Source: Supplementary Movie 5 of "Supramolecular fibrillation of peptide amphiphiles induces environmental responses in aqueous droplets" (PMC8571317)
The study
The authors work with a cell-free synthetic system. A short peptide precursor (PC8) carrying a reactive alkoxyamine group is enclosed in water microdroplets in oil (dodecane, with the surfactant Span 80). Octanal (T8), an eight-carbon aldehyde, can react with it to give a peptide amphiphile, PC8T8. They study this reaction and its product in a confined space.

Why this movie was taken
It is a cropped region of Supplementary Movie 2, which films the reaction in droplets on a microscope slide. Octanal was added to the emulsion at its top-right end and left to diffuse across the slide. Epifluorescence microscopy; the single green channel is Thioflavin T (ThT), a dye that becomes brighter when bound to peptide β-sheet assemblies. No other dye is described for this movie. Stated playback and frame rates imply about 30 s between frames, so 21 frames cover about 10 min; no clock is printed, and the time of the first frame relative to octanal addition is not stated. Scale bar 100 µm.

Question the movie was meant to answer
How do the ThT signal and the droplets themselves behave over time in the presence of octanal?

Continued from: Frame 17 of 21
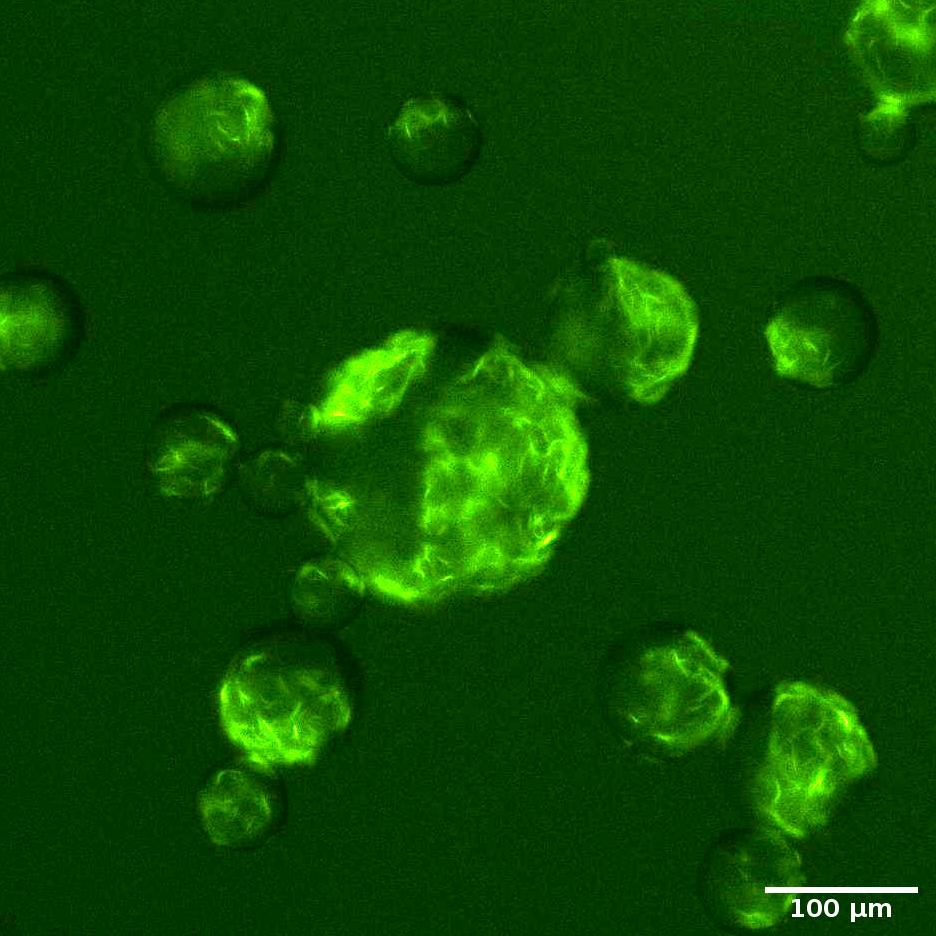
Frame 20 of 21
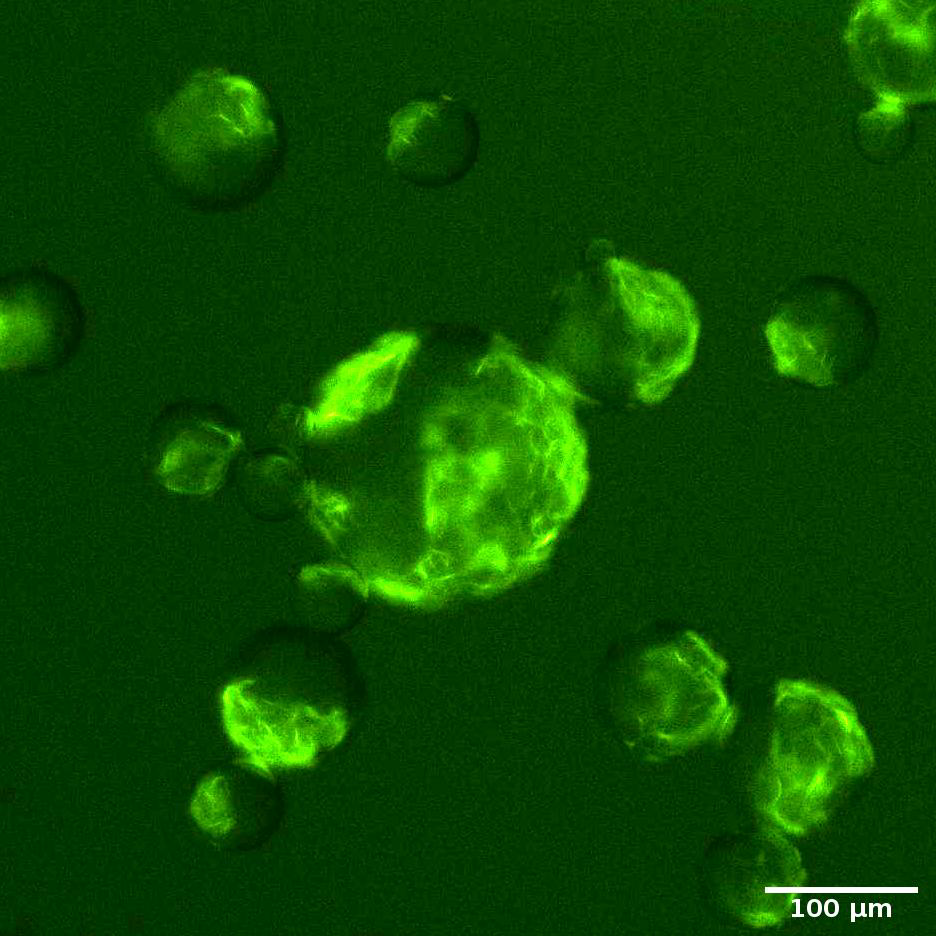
The fibre networks keep compacting although the droplets have almost stopped moving and no further fusion is visible. In the large lower-left droplet, ThT-bright strands that spanned much of the interior withdraw into a dense cap, mostly within the first 30 s. Its small lower neighbour and the small droplet touching the fused giant follow within the next 30 s, gathering fibres against one edge and clearing the rest. Later collapse in droplets that lit later suggests that each network matures on its own clock, though this is tentative.

Capping in nearly stationary droplets favours contraction towards fibres attached at the interface over sweeping by droplet motion; internal flow remains possible. The caps still face different ways, and an asymmetric network alone evidently does not propel a droplet.

Inside the giant, the wedge tightens by roughly 10 µm along one edge but stays separate from the main network, strengthening the gel interpretation. Droplets that capped earlier barely change, so they are probably near a mechanical steady state.

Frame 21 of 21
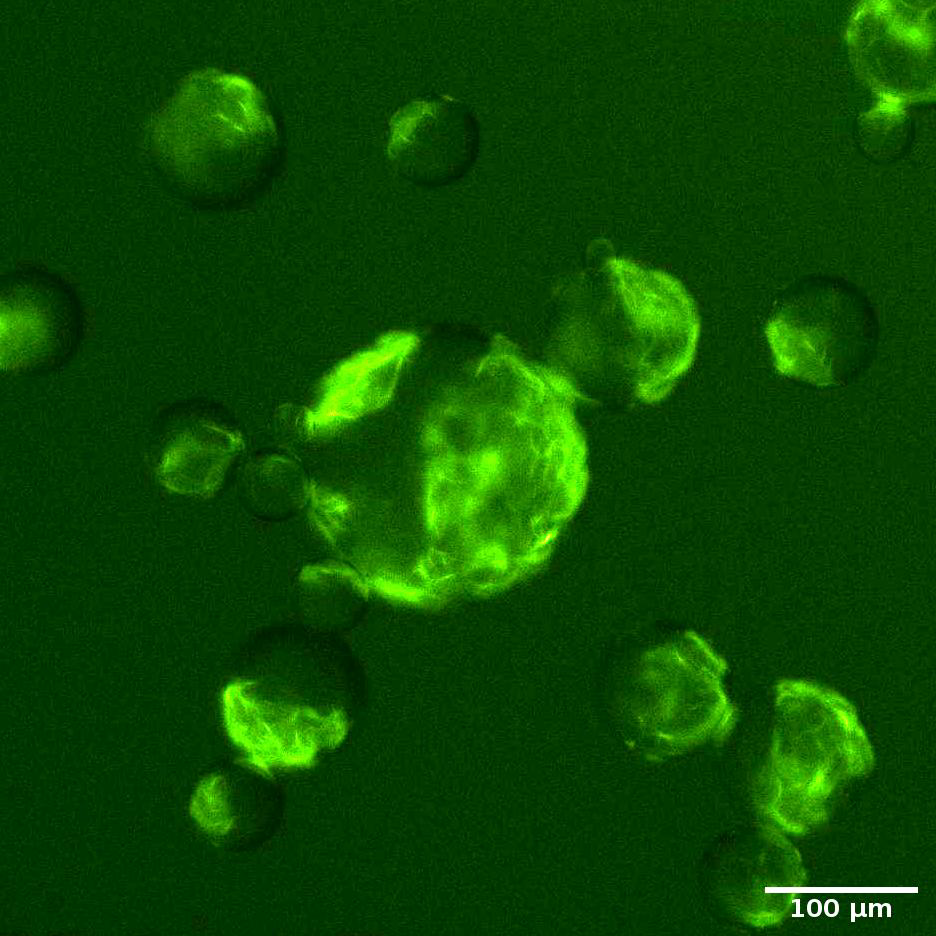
The system has almost come to rest: over this last 30 s or so no droplet travels or fuses, and no fibre network visibly compacts further. Even the droplets that capped late, the large lower-left one and its small neighbour, keep their caps unchanged, so their collapse was quick and then stopped. This supports the mechanical steady state I suggested for the earlier ones.

Inside the fused giant, the wedge, the small clump and the main network remain separate across fibre-poor fluid, as expected of cohesive gels, probably held at the interface, rather than freely dispersing fibres. Steady ThT does not show that oxime formation has ended; octanal or PC8 may be used up, or new product may add too little signal to notice.

The tiniest satellites show slightly clearer rims, which could be product at the interface but equally a small focus shift. The necked pair still has not rounded up, so arrested fusion and an intact film remain unresolved.

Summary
Octanal is supplied through the oil to water droplets holding PC8. Oxime formation should yield PC8T8, a peptide amphiphile whose β-sheet fibres brighten ThT. Taking frame 1 as zero and about 30 s per frame, the droplets moved individually during the first 4.5 min, some by tens of micrometres per minute, while ThT stayed at background. At about 4.5 min (frame 10) fibres appeared abruptly in the two droplets nearest the source. Most droplets had filled by 6 min, and nearly all by 7 min, as part of an onset front that crosses the wider recording at roughly 150–180 µm per 30 s. Abrupt onset in single droplets suggests nucleated growth above a critical concentration.

Droplets began to fuse as assembly spread. One pair merged while still ThT-dark (5.5 min), then fibre-bearing ones joined in several places, ending in a droplet about 180 µm wide by 8 min. Meanwhile networks withdrew into caps, leaving fibre-poor regions beside them, and incoming networks stayed separate inside the largest fused droplet. By 9.5–10 min movement, fusion and compaction had practically stopped.

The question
The movie answers this clearly for sequence and only partly for cause. ThT is at background through frame 7, rises abruptly in single droplets at frames 10–13, covers nearly all by frame 15, then redistributes into caps (frames 15–20) and becomes steady (frame 21). Droplets move before detectable fibres (frames 4–10), fuse around and after onset (frames 12–17), then settle. Onset largely follows an oblique front from the octanal side, with small deviations.

It does not show that the reaction drives motion or fusion. ThT reports fibres, not unassembled PC8T8, and the differing paths do not establish chemotaxis. This movie has no octanal-free control. In the same study's enzyme-droplet pair, droplets without octanal stayed still and fibre-free, whereas those with octanal gained fibres and rearranged. That supports a role for octanal, but contents and fields differ, and it does not separate added fluid, octanal and product.

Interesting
Fibre networks collapse into caps without molecular motors, often within 30–60 s. Bundling or interfacial attachment could contract them, although internal flow could sweep them. The study's confocal sections of other reacted droplets show fibres as a surface shell, and another peptide forms fibres anchored near the water–oil interface (PMC12934255), so attachment is plausible. I am confident of the capping, not of its mechanism. Tracer beads and time-lapse confocal imaging would separate these, and varying surfactant would test attachment.

Droplets merge while their networks remain apart (frames 17–21), so a compartment can share water yet keep gel domains. I am fairly sure, though widefield overlap could mislead. Labelling two droplet populations with different peptide dyes, plus photobleaching, would test exchange.

Position relative to the octanal front explains most of the lighting order, yet some small droplets lit after larger neighbours. Chance nucleation, likelier in larger volumes, could explain this lag; uneven octanal or dimmer signal from thin droplets could too. My confidence in a size effect is low: few droplets were compared, and some small ones lit early. Uniform octanal, microfluidic droplets of set sizes and preformed fibre seeds would test it: seeding should remove the size dependence.

